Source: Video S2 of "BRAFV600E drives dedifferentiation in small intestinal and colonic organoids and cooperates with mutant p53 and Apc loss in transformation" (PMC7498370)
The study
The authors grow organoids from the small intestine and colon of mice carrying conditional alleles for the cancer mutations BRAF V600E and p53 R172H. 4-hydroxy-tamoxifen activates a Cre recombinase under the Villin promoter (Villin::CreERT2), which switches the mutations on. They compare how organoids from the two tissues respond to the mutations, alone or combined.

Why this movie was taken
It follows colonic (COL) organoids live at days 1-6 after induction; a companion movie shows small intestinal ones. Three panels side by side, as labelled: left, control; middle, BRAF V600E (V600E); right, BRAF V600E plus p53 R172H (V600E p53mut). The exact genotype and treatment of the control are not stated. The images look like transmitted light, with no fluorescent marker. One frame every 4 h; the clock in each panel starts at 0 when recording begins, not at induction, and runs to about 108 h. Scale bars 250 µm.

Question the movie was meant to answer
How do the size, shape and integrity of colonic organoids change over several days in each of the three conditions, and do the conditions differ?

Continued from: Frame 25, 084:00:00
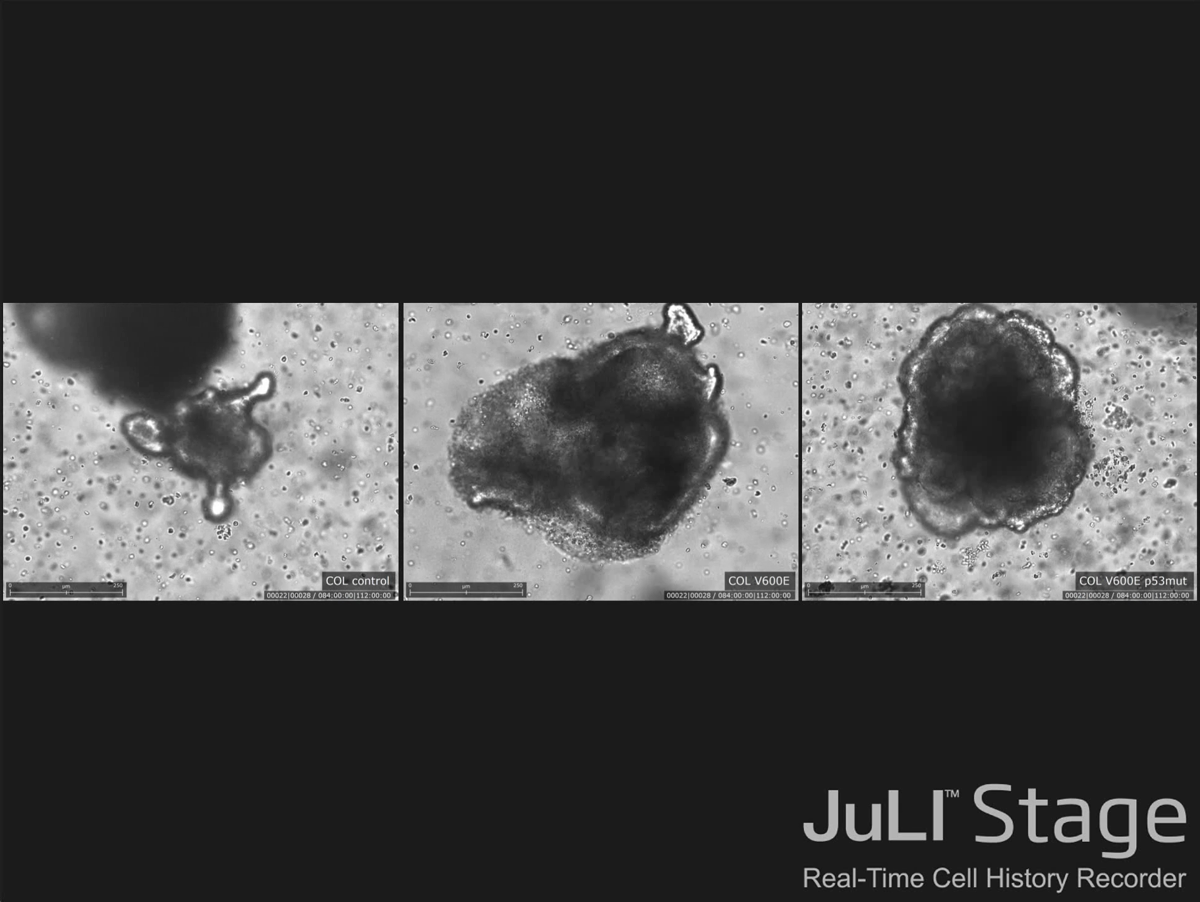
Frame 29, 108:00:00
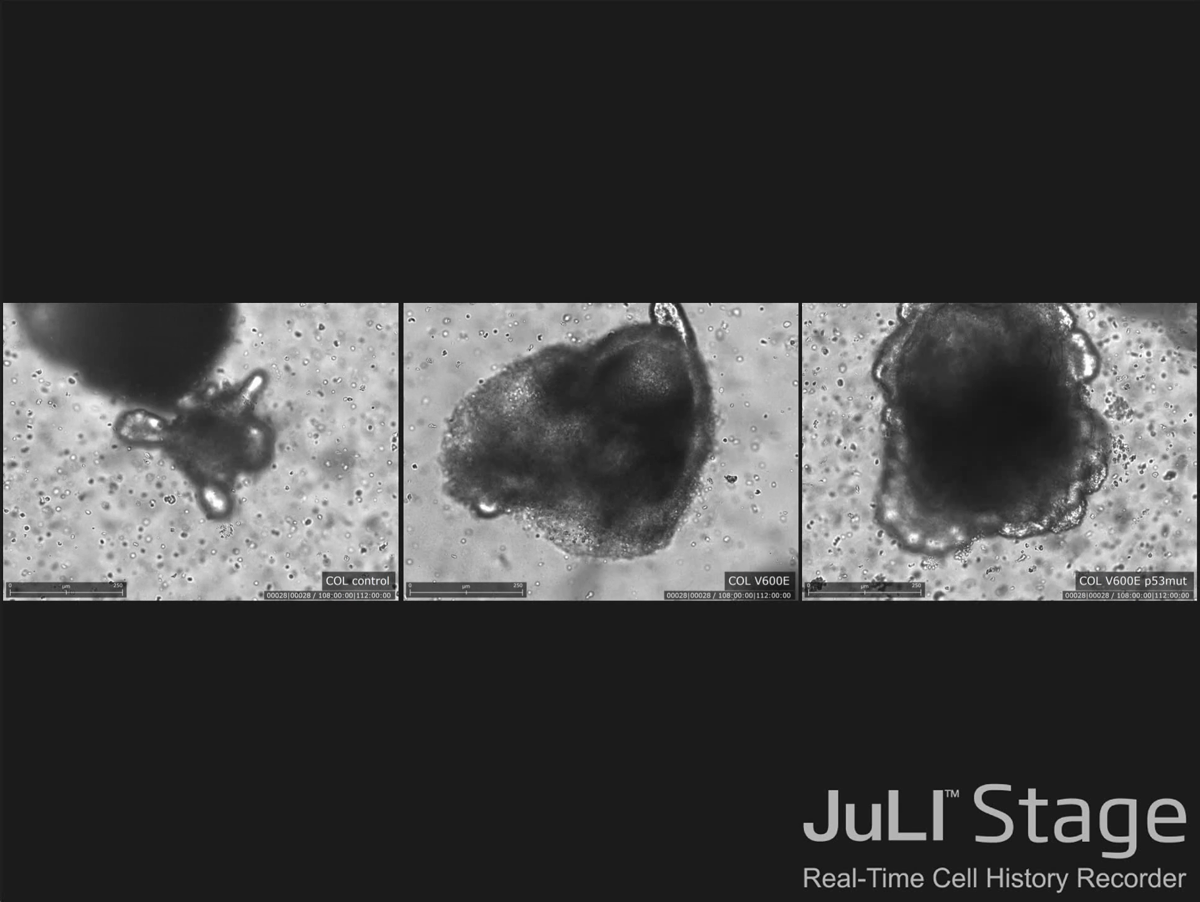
The double mutant is still expanding while V600E has stopped growing. It widens from about 435 to 530 µm and its upper dome leaves the field, so its full length is now unknown. Its shoulders swell into thick-rimmed buds, its lower margin becomes beaded, and one side pushes into the neighbouring island of loose cells. The epithelium is probably folding as division adds area, while the core, still dark, retains cells.

The V600E organoid gains no more than about 2% in visible area and ends near 610 µm. Its protruding bud lengthens out of view, then its base broadens into the outer wall, while the smaller neighbouring bud is absorbed by 96 h. The lower outer edge, already blurred, turns wholly granular, suggesting that poor cohesion or shedding is spreading along it. A small rounded bud survives at the far flank, so the earlier pouch was not wholly lost.

In the control, the side pouch lengthens, while the stalked bud becomes shorter and broader between 96 and 108 h, the only twelve-hour gap between images; the body grows little. The contrast fits p53 restraining BRAF-driven growth, but single organoids, unequal starting sizes and no p53-only panel leave this untested; crowding or limited nutrient supply could also slow V600E.

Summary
Colonic organoids are closed epithelia in which division adds area, sheet bending makes buds, luminal fluid stretches the wall and dying cells are shed. The control's three rounded lobes formed small buds by 20 h, became angular by 36 h and a compact body by 52 h, then extended a few narrow buds. Its visible area grew by about half between 20 and 108 h, much of it in buds. The V600E organoid started large, about 440 µm across, with intact thick-rimmed lobes beside a granular flank. Its area gain per 16 h fell steadily, from about a quarter (4-20 h) to 5% (68-84 h), and growth had nearly stopped by 84 h, near 610-630 µm. Its lower outer rim faded from 68-84 h and was granular by 108 h, suggesting that poor cohesion or shedding had spread. The double mutant began as a small granular cluster, consolidated into lobes by 20 h, and survived a lobe collapse between 44 and 48 h. It kept gaining about a third or more in area per 16 h from 20 to 84 h and reached about 530 µm wide at 108 h, with a scalloped, mostly continuous rim. Dark cores in both mutants probably reflect thicker tissue and retained dead cells.

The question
The movie answers partly. The three organoids clearly diverge. The control stays small and buds (52, 68 and 108 h). V600E roughly doubles in projected area, from 0.12 to 0.24 mm², then stops and loses sharp edges (0, 84 and 108 h). The double mutant grows about sixfold, from 0.04 to at least 0.24 mm², and keeps most of its rim (0 and 108 h). The mutants grew by similar proportions up to 20 h and diverged afterwards because V600E slowed; after 20 h V600E grew by about the same proportion as the control. This fits mutant p53 helping BRAF-driven colonic epithelium to sustain growth. It does not establish cause: each condition shows one main organoid, starting sizes differ, a dense mass abuts the control, there is no p53-only panel, and no marker reports division, death or recombination. V600E's larger size could itself limit growth. The pattern is also not general: a colonic double mutant in companion Video S3 does not visibly enlarge over about 70 h, and in the small intestinal companion it is the double mutant that becomes a dark, shedding mass while V600E forms new rimmed cysts.

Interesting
1. A double-mutant lobe fell from about 165 to 110 µm tall between 44 and 48 h, yet the organoid kept growing. Its fluid may have emptied into a shared lumen; a few fragments along the withdrawn edge keep a leak possible. The collapse is clear; the route is uncertain. A luminal dextran tracer, imaged every few minutes in three dimensions, would distinguish internal emptying from a leak.

2. Control buds grew out while the central body changed little after 52 h. Division may be confined to crypt-like tips, with cell loss balancing it in the body. The shape change is clear; the mechanism is a guess. EdU pulses, Lgr5 and cleaved caspase-3 staining would test it.

3. In V600E, intact lobes coexisted for days with granular tissue that stayed within a smooth, expanding outer margin. This could be shed cells trapped in a gel pocket rather than failing epithelium; the double mutant in Video S3 also lies beside a pocket of rounded cells. The later rim loss may reflect uneven recombination or BRAF response, or a starved core. It is not a field-wide focus shift, because gel particles stay sharp, but thickening could blur the edge. In mouse caecum, BRAF V600E raised proliferation without detectable senescence or apoptosis (PMC11208045), so arrest cannot be assumed. Confidence is moderate. Recombination genotyping, phospho-ERK, E-cadherin and death markers, in size-matched organoids with and without MEK inhibitor, would separate these.

